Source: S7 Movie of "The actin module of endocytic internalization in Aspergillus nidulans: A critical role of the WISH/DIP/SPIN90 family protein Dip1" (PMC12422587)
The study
The authors film fluorescent F-actin reporters in living hyphae (tubular cells that grow at the tip), in normal cells and in mutants of endocytic and actin proteins, to study how actin takes part in endocytosis. The reporters label cortical spots called actin patches (sites of endocytosis), actin cables, rings at septa, and an apical spot, the Spitzenkörper.

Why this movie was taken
It is part of the basic description of actin patches and cables. A hypha expresses Lifeact-GFP, a small F-actin-binding peptide fused to GFP; no mutation or drug is mentioned. There is one panel, shown in inverted grey (darker = more Lifeact-GFP). The caption says the movie focuses on a peripheral actin cable. It is an x,y,t series acquired at 5 frames per second; the file seems to hold about one distinct image per 0.4 s. The clock (s.ms) runs from 00.000 to 119.400. No scale bar is given. The printed side text is the authors' label, not data.

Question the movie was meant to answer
How do actin patches and the peripheral cable behave over time, and what, if any, is their spatial relationship?

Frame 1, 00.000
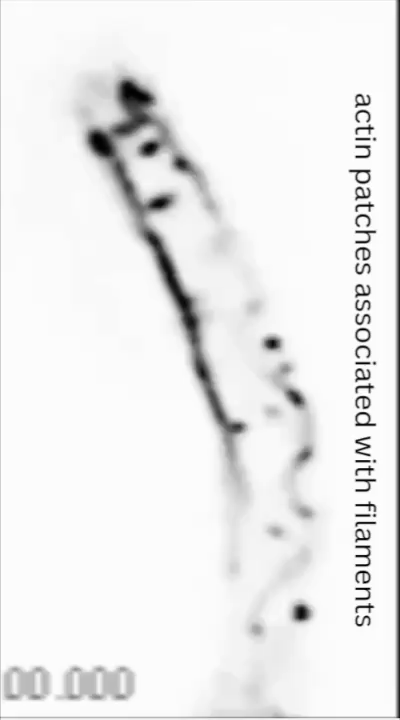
This is the growing end of an *Aspergillus* hypha, a tube that extends by delivering secretory vesicles to its apex and recovers membrane by endocytosis, mostly in a collar just behind it. Both processes use F-actin, which Lifeact-GFP reports here. From other work in fungi, formins build the bundled cables that serve as myosin-V tracks for vesicles, while Arp2/3 builds the branched networks of endocytic patches, which typically assemble, push a vesicle inward and disassemble within tens of seconds. The movie asks whether these two kinds of structure behave independently or meet in space.

At this moment the hypha has a strong, nearly straight peripheral cable along one flank, thinning away from the tip; its uneven signal could reflect varying bundle thickness or patches lying on it. The opposite flank carries a fainter, winding filament with several patches along its course, while other patches appear to stand free. The heaviest F-actin lies near the apex, in an irregular mass and in a compact spot at the cable's apical end. These are probably clustered collar patches, although the mass could include the Spitzenkörper. One patch abuts the cable farther back, but a single frame cannot separate attachment from chance overlap.

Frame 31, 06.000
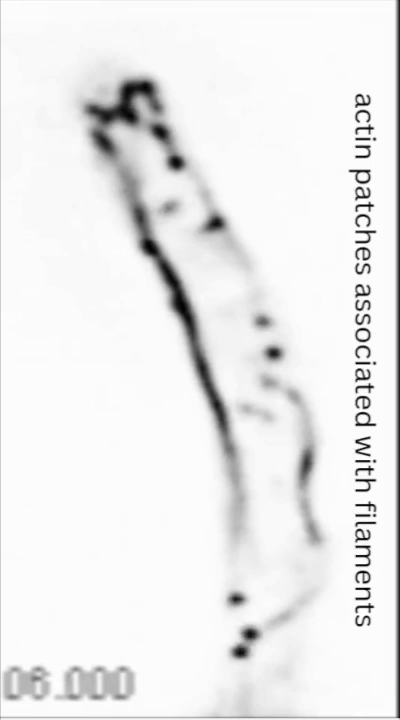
Patches turn over within seconds while the peripheral cable persists as a longer-lived scaffold. The patch abutting the cable farther back flickers, fades by about 4 s and leaves the cable intact, so any attachment was brief. Nearer the tip, the elongated patch beside the cable holds until about 4 s, then weakens, consistent with disassembly of its F-actin, although movement out of focus would look similar. On the opposite flank, a patch appears around 2 s at the basal end of the thin filament and strengthens in place, as expected if Arp2/3 is building a network there.

The once free-standing rear patch shifts inward, reaching the end of the faint filament near 3 s. At 3.8 s it stretches into a streak along the filament's course, and by 4 s it is compact again at the site of a weak patch farther along, so it probably slid there. It then stays at or near the filament's swinging end and by 6 s meets another basal patch. In budding yeast, endocytic vesicles associate with actin cables for a few seconds after internalization [PMC4775215]; something similar may be happening here.

The apical mass opens into an arch joined to a newly strengthened spot across the tip, favouring clustered patches or short filaments over a single Spitzenkörper.

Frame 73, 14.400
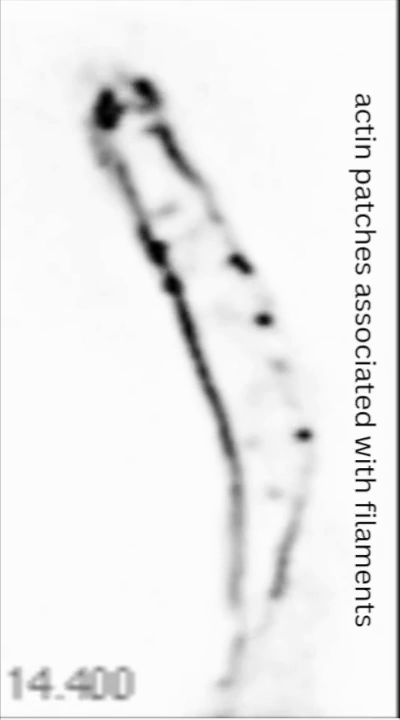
The flank opposite the main cable is remodelled: a second cable-like bundle takes shape behind the apex while patches turn over along it. The beaded patches there dim or drift inward by about 9 s, then a short F-actin segment strengthens and lengthens rearward until 14.4 s. Formin-driven assembly and bundling could do this, as could a cable sliding into focus. The long-lived patch behind it weakens at 11.6 s and is gone by 13 s, while its basal neighbour, faint at 8.8 s, becomes strong. Two more patches appear farther back near 10 s and strengthen almost in place, as expected of local Arp2/3 assembly.

Near the base, patches and the thin filament meet. Two patches merge at the filament's end by about 6.5 s; a spot lies on the filament at 9.6 s and beside it from 10 s, possibly the same body letting go. The patch just beyond the main cable's basal end stays compact until about 10.6 s, then moves inward, fading as it reaches the thin filament near 11.6 s. Internalization toward a filament fits that order, and the main cable's end later occupies the vacated stretch.

The winding filament straightens and its densest stretch shifts basally, so these thin cables are mobile, perhaps pulled by myosin. The main cable holds its course; its two swellings become more distinct, probably patches lying on it. The apical arch resolves into two masses, supporting clustered actin rather than one Spitzenkörper.

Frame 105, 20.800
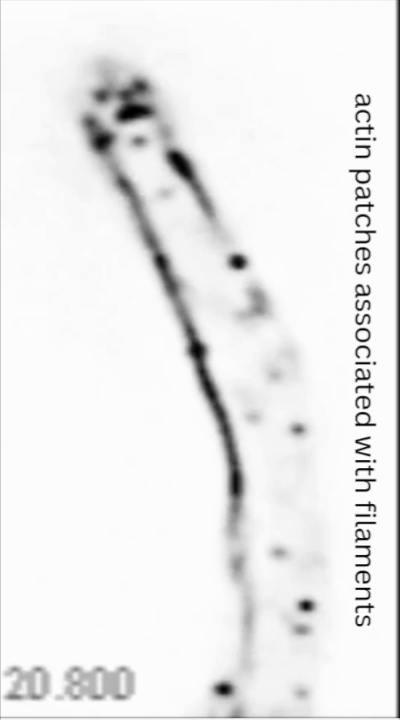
Patches and cables now look spatially linked, but the link is short-lived. On the main cable, the two swellings weaken almost in place while another appears farther back by 16.6 s and persists. This fits patches assembling and disassembling on a stable scaffold better than transport along it, though local bundling could look similar. The short apical bundle opposite gains a stationary, strengthening swelling as its apical stretch thins, perhaps another patch forming there.

The winding basal filament bows toward the cortex and fades by about 17.6 s, while a patch at its basal end grows and outlasts it. That patch, once built, evidently does not need a visible filament. The patch beside the main cable's basal end also strengthens as the cable there shifts inward.

Between the flanks, a spot strengthens and fades over about 5 s, probably a cortical patch seen face-on. At the apex, the two masses merge, then resolve into a transverse clump and smaller spots, as expected for busy patch turnover.

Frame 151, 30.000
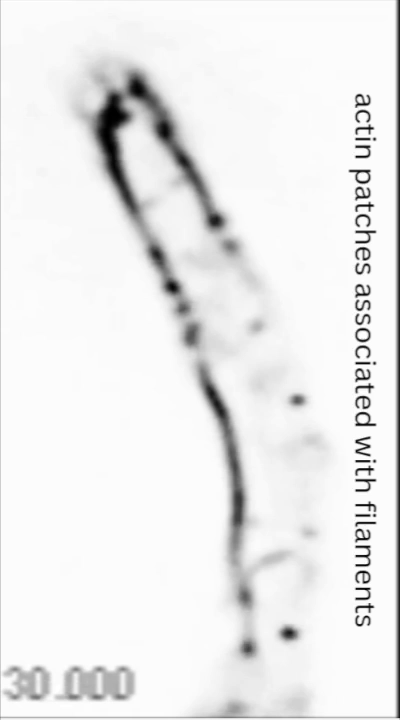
The two flanking cables are being rebuilt, and F-actin now visibly bridges the hypha. Opposite the main cable, the short bundle extends to the apex, briefly joins the main cable in an arch at 25.4 s, separates by 27 s, and becomes a beaded cable ending basally in a spot. Formin-driven assembly near the tip probably contributes, though capture of existing filaments would look similar.

The main cable thickens near the apex from 28.4 s, but its persistent swelling fades by about 27 s and the cable there becomes a row of beads with a gap. The scaffold is therefore less stable than I suggested: it may be locally severed or unbundled, with patches left along it, or partly out of focus.

Near the base, a thin filament arches from the main cable to a strong patch at 25.4 s, then swings apically away while the patch persists. This contact is transient and not needed to maintain the patch. The patch at the main cable's basal end disappears by 23.8 s, just after the cable reached it.

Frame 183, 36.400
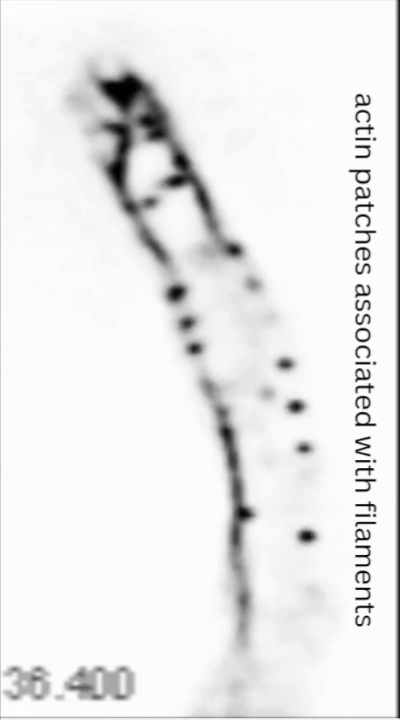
Several patches now form where thin filaments meet the cables, the clearest sign so far of local assembly at a patch–filament junction. The faint filament crossing between the flanks condenses by about 32 s into two dense stubs, one on each cable. Both persist for seconds, as expected if patches assemble at its anchor points, though the filament may simply have broken and bundled. Farther back, a faint side stub on the main cable strengthens after 34 s into a distinct patch.

Other patches need no visible filament: along the opposite flank, three strengthen almost in place at staggered times, joining one that persists. The strong basal patch instead crosses the hypha: it moves inward from about 30 s, dims and flickers on the way, reaches the main cable beside a short branch by 32 s, and is gone within the next second. Inward travel before disappearance is what an internalized endocytic vesicle shedding its actin would show, and arrival at a cable would suit onward transport; the flicker suggests that it also moved in and out of focus.

The main cable's thinned stretch recovers while its gap remains beaded, so remodelling is local. After 33 s its thick apical stretch breaks up as F-actin gathers at the apex, perhaps in clustered patches.

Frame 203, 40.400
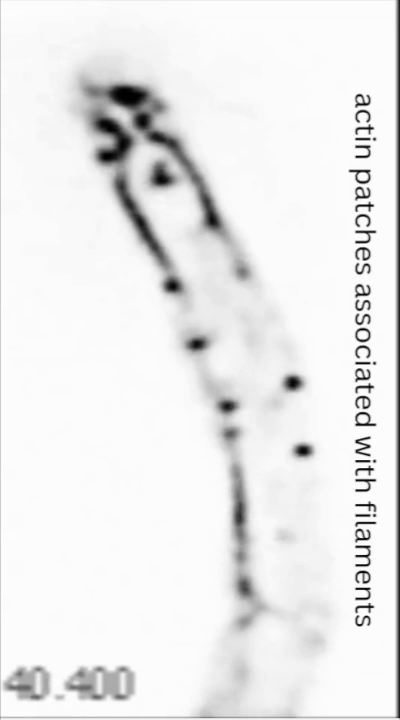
Patch turnover now includes departures from both cables and cortex. The side patch on the main cable vanishes between 37.8 and 38.4 s, briefly leaving a thin spur. The two bridge remnants first rejoin end to end in a beaded bar at about 37 s, which makes fragments of one bundle likelier than two independent patches; the bar then parts beside the main cable, and the remnant there fades by 38.4 s. The other stays dense but separates from its cable by 40.4 s and lies free in the cytoplasm, probably a severed piece of bundle, although an internalizing patch remains possible. On the opposite flank, the rearmost patch moves inward as it dims after 38.4 s, the order expected when an endocytic vesicle is internalized and its actin disassembles, while two patches farther forward merge into one.

The main cable's gap lengthens rearward: its basal segment thins at the apical end, leaving discrete spots, while its apical segment stays smooth. This supports patches outlasting the cable beneath them, though bundle fragments remain possible. A fine branch forms at its basal end.

Near the apex, the flanking cables rejoin in an arch by 38.4 s, then part by 40.4 s, while F-actin compacts into a transverse body, possibly patches or Spitzenkörper-associated actin.

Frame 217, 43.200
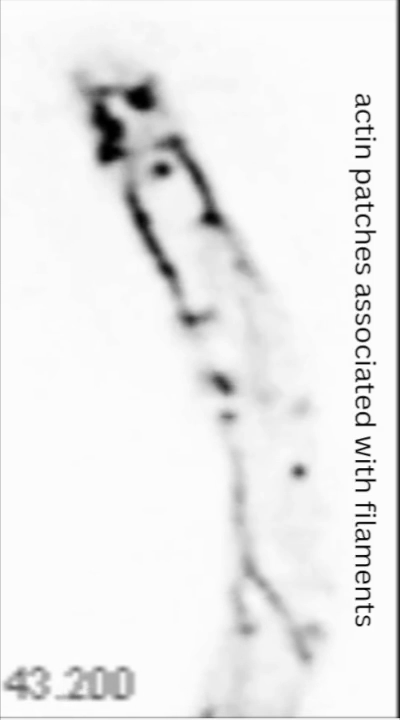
Patches in the main cable's gap now move together with the cable system. Three spots there shift apically while the lowest free patch opposite shifts basally, so whole-hypha drift is not the cause. The leading spot travels most steadily, becoming a transverse bar as the apical segment extends back to meet it by 43.2 s. The spots may be tethered to filaments too thin to see, pulled by myosin or cable flow, although bundle fragments remain possible.

At the main cable's basal end, the fine branch extends to the opposite cortex by 41.8 s, then becomes a straight fork whose junction moves apically as the parent cable thins. Unzipping of existing filaments explains this more simply than new assembly alone.

Opposite, one free patch disperses inward by 41.4 s, and the spot trailing the bundle peaks then fades by 42.8 s, both consistent with patch disassembly. The free cytoplasmic body instead compacts and persists, weakening the case for a brief, uncoating endocytic patch. At the apex, F-actin regroups into flank masses.

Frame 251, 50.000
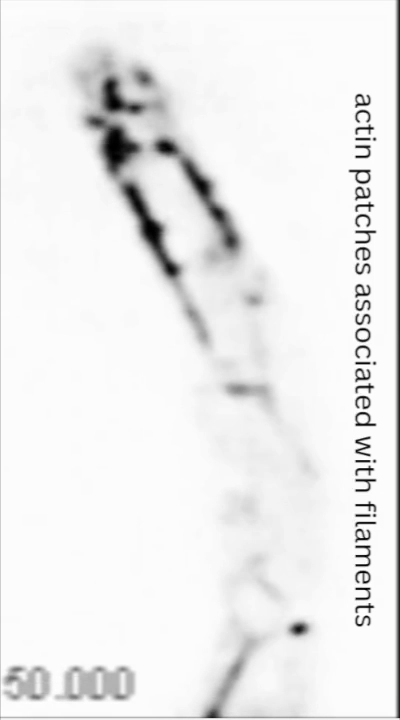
Both flanking cables now extend rearward near the tip while the basal actin is dismantled. The spot capping the opposite cable disappears by 46.6 s, and the cable then passes its position, becoming beaded by 50 s. The main cable's apical segment likewise grows past its terminal spot, which fades in place. Formin-driven assembly or sliding of bundles would both fit.

Behind it, the next spot gives way to a transverse filament by 48.8 s, later joined to a thin strand toward the opposite cortex. This strengthens the idea that gap spots sit on filaments, or are themselves bundle fragments.

The basal fork loses contact with the opposite cortex and closes into one strand by 45.4 s, consistent with zippering; its apical part then fades. A patch remains near the lost contact, dims at 47.8 s and returns strongly, perhaps by reassembly or refocusing.

The free cytoplasmic body fades from about 45.4 s and is gone by 48.8 s, so my argument from its persistence was too strong: delayed patch disassembly remains plausible.

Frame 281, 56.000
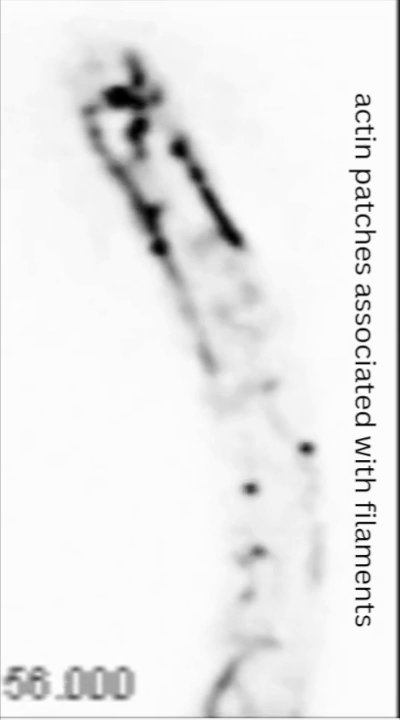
The hypha now forms a new patch on a thin filament, strengthening the spatial link. The strand leaving the main cable's gap reaches the opposite cortex and extends along it by 54 s; from 54.6 s a patch appears on this path and intensifies in place over about a second and a half. Local Arp2/3 assembly there is likely, though a patch could have caught the strand.

The basal dismantling I described is partly reversible. The main cable's basal segment lengthens apically until about 53 s, reaching the gap spots, then retreats into a fork, leaving a row of spots. Ahead of them, another patch reaches full strength within about 0.4 s at 55.2 s without an obvious filament and is already weaker after 56 s; so abrupt an onset suggests a patch entering focus rather than assembling there. The strong patch opposite dims abruptly by 52 s as a brief spot appears on the basal cable, but returns weakly near its own site within a second, so flicker in focus is likelier than inward transfer.

Near the apex, F-actin leaves the main cable's dense end and gathers centrally from 54 s, exposing a thin cable curving toward the tip. The opposite cable becomes smoother and denser basally, probably by bundling, while its apical hook fades.

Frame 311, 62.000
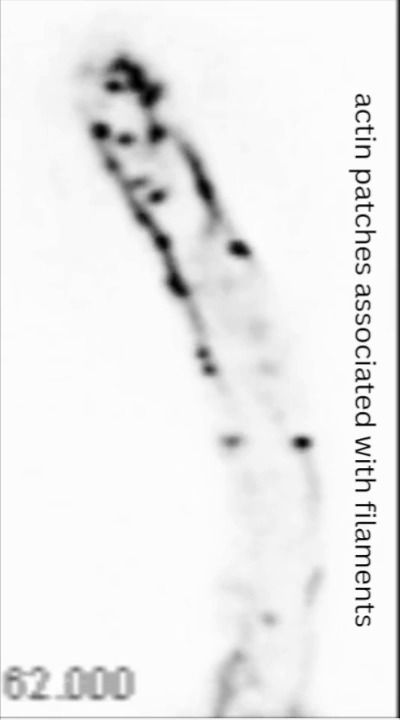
Patches and cables now come apart, which shows that patches can stay at the cortex without the cable. The opposite cable's basal part peels inward from 58 s, leaving a short rod at the cortex that compacts into a spot by 62 s. Probably a patch was already anchored there and the cable was pulled or unbundled away, although a severed bundle end could also round up.

On the main cable, a side projection narrows to a stub by 60 s, then separates inward as a free spot by 61 s. That fits an internalizing patch, or a broken branch. Farther back, a swelling forms on the cable after 59 s and two small spots follow near its basal end, supporting local patch assembly on filaments.

The patch formed on the crossing strand persists as the strand fades, so the filament may help position it but is not visibly needed to keep it. The gap spots fade within about 4 s. At the apex, central F-actin briefly arches toward the opposite cable, then breaks into spots.

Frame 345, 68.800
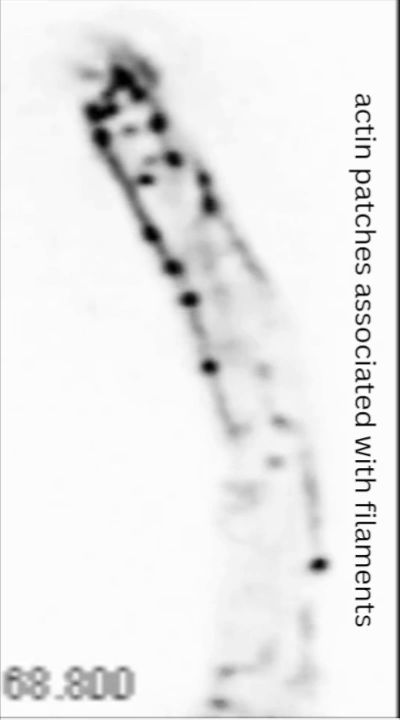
The hypha now shows that a patch and the cable it touches are taken apart separately. The main cable extends rearward and by about 64 s reaches a patch that was already there; that patch strengthens until about 67 s, then vanishes before 68.8 s, leaving the cable's basal end in place. Opposite, the cortical spot left by the peeled cable weakens from 65.4 s, shifts inward as a streak and disappears, while a fine filament lengthens past its site. Inward movement with fading fits endocytic internalization and actin disassembly, strengthening its reading as a patch rather than a rounded bundle end.

The earlier crossing-strand patch dims by 65.4 s as a filament is rebuilt along that cortex, and a new patch assembles in place on it farther back. Near the apex, a bridge between the flanks at 66.6 s resolves into two spots within about a second, repeating the earlier condensation; patch nucleation or bridge breakage would both fit. On the main cable, the double swelling separates into two spots, and another forms ahead.

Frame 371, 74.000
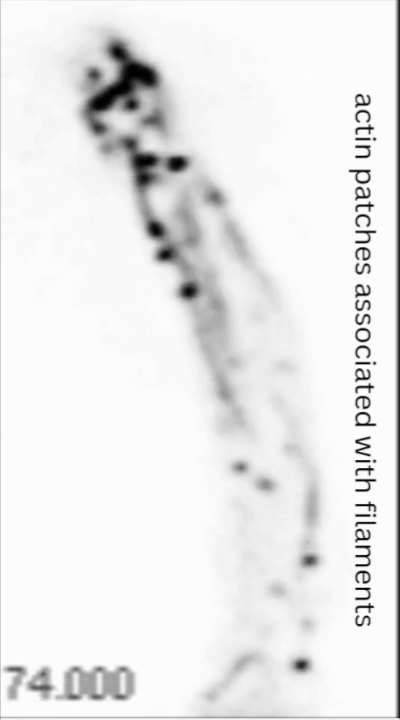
The hypha's main cable bends away from the cortex near the apex, and patches and cable again part. Its apical end shifts inward from about 71.4 s, leaving a small cortical spot by 73.2 s, and by 74 s meets a transverse pair of spots that had strengthened between the flanks. Myosin pulling or tension through that connection could move the bundle; an already anchored patch may be left behind, though fragmentation of the cable end is possible.

Farther back, the rearmost of the cable's four spots fades in place from 71.4 s and is gone by 73.2 s while the cable remains, as expected of patch disassembly. The two spots nearest the apex draw together without merging while the third keeps its distance, so they are not all fixed to the cortex or to one rigid bundle. A diffuse strand gathers beside this stretch, perhaps a cable joining it.

The strong basal patch opposite, at the end of the filament along that cortex, weakens after 72 s but persists, while another appears abruptly at 74 s farther back, too suddenly to exclude refocusing. Two small spots also strengthen in mid-hypha without an obvious filament.

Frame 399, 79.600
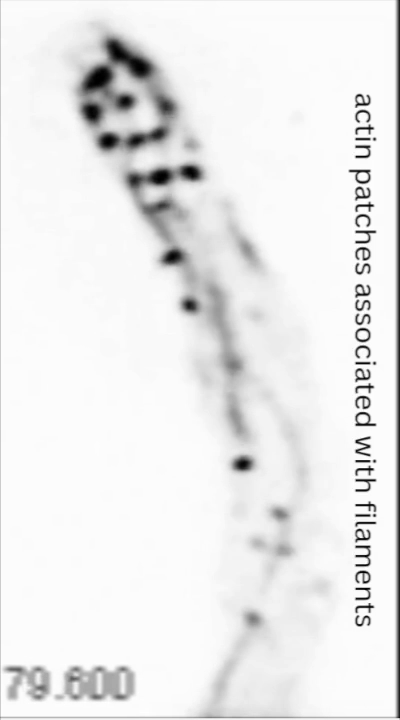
Near the apex, the hypha again turns a bridge between its cables into discrete spots. The transverse pair merges into a bar by 75.8 s and at 76.8 s reaches toward the opposite cable through a beaded line; by 77.8 s it has become a row of spots, while that cable's apical end has receded. Bridge breakage with condensation fits this order, though patches may have assembled on it. A second transverse row forms ahead, perhaps patches of the endocytic collar.

On the main cable, one spot fades by 77.8 s while its neighbour and the cable persist, so turnover is individual. The diffuse strand alongside sharpens, probably by bundling.

Farther back, one mid-hypha patch strengthens in place just beyond that bundle's end, while its partner moves toward the opposite filament. The abrupt basal patch vanishes by 76.8 s. Another appears ahead of the basal filament, which reaches it by 79.6 s: here the patch came first, so filaments can also find existing patches.

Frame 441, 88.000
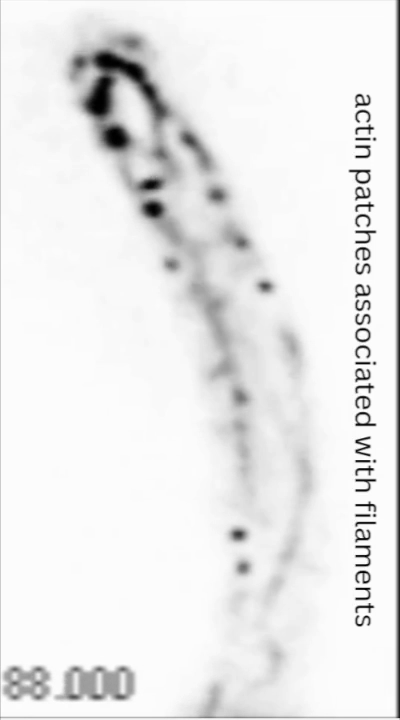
Opposite the main cable, the hypha assembles a staggered series of patches: one strengthens near the apex by 82.4 s and others follow farther back, nearly in place, along a faint strand. From 85.2 s a cable forms through earlier central spots and joins the apical F-actin in an arch by 88 s. Spots may therefore be incorporated into a growing or bundling cable, rather than only forming on one.

On the main flank, a thin crossing filament seen at 81 s gives way to a dense, persistent spot at its anchor by 82.4 s, again fitting patch assembly there or filament condensation. Two cortical patches beside the inward-lying cable later fade separately, leaving the cable.

Near the base, the patch reached by a filament strengthens as the filament recedes, then vanishes by 86.6 s, so visible contact was not needed to sustain it. Opposite, a faint halo contracts into a sharp spot at about 83.6 s, opens into a halo again at 84 s, and is sharp from 84.4 s until nearly 86 s, suggesting that some abrupt appearances and disappearances are patches crossing the focal plane.

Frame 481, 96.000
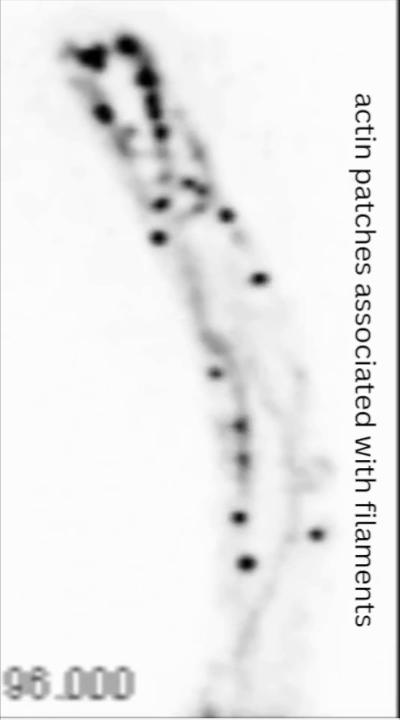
The hypha now converts spots into filament and back, blurring the line between patch and bundle near the tip. On the main flank, two close spots draw together by 89.4 s, weaken into short streaks, and by 92 s form a hook continuous with a thin filament along the cortex; by 96 s its end is again a compact spot. Those spots may have been patches losing branched actin to expose a filament, or filament knots, which weakens my reading of persistent anchor spots as patches. Just behind, a spot appears at 93.4 s and strengthens in place, a better patch candidate.

Opposite, the arched cable forks from 90.6 s, one arm reaching the cortical strand, then that arm fades as the cable becomes beaded. Unzipping or a new branch would both fit.

Farther back, patches behave steadily: two opposite persist for over 6 s, and a basal one builds gradually from 93.4 s beside the thin cable. The pair behind the main cable also persists; its leading member shifts apically and the other stays, so mobility differs between neighbours.

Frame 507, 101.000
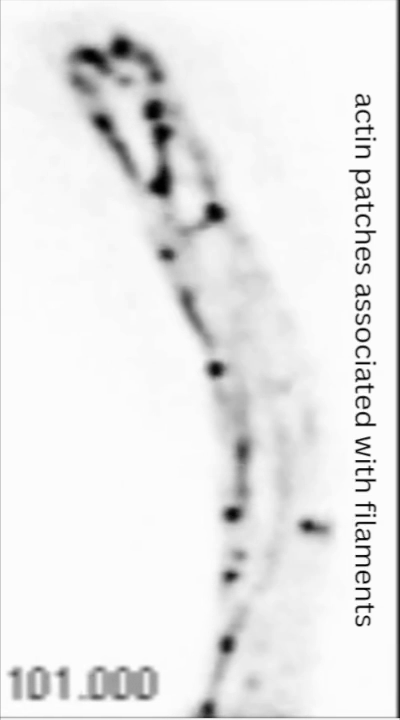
The hypha builds a patch directly on a filament: near the base, where a thin cable crosses to the main flank, a spot appears by 99.4 s and strengthens in place as the filament stays visible. Arp2/3 assembly beside existing F-actin is likely, though local bundling could look similar.

On the opposite flank, the rearmost of the two long-lived patches vanishes by 97.6 s, leaving a faint streak, and the basal patch beside the thin cable becomes elongated by 101 s, its dense part shifted inward, perhaps during internalization. On the main flank, a strong spot builds on the weak cable by 97 s. Of the pair behind that cable, the trailing patch holds until about 100 s, then weakens and doubles, while the leading one dips and recovers.

Near the tip, a crossing filament links patches on the two flanks by 97.8 s. On the opposite flank, paired spots on a short curved filament fuse and move rearward, reaching the crossing filament's end by 101 s as the patch there disappears, so spots probably travel with remodelling filaments. The central beaded cable parts from the apical F-actin while its basal spots coalesce. On the main flank, a cortical spot gains a rearward filament that converges on that mass, favouring bundle reorganization over independent patches here.

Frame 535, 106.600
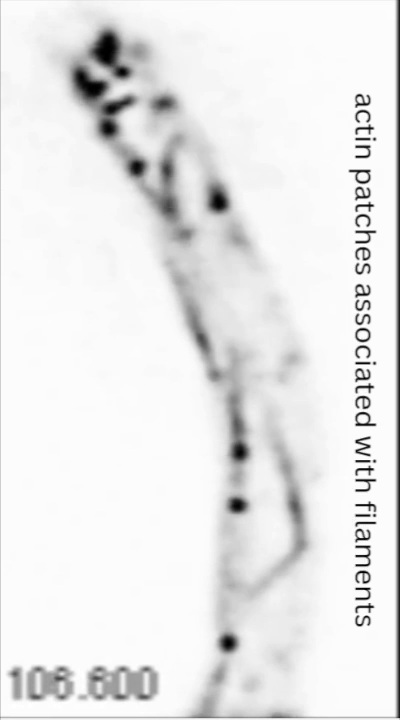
The hypha's basal thin cable is drawn toward the cortex opposite the main flank and kinks sharply by 106.6 s, its bend close to where a brief patch stood at 104.8 s. The cable was probably captured or pulled at that site; assembly of new filament there could look similar. The elongated patch beside it divides at about 102.4 s: a diffuse part stays at the cortex, while a compact part moves inward and apically and flickers out after 104.2 s, as an internalized patch might.

On the main flank, three patches are lost while filament remains at two of their sites: the spot near the tip by 103.8 s, the one behind it after 104.8 s, and one farther back after 105.6 s. Neighbouring patches persist, so disassembly is individual.

Nearer the tip, the central cable's spots coalesce into a smooth rod, then weaken to expose a thin, curved filament, while the adjoining filament on the main flank condenses into two spots, further evidence that some spots here are bundle remodelling. The opposite-flank patch doubles by 103.8 s; the new apical member strengthens as the original and its crossing filament fade, suggesting successive assembly at neighbouring sites. F-actin gathers into larger clumps at the apex.

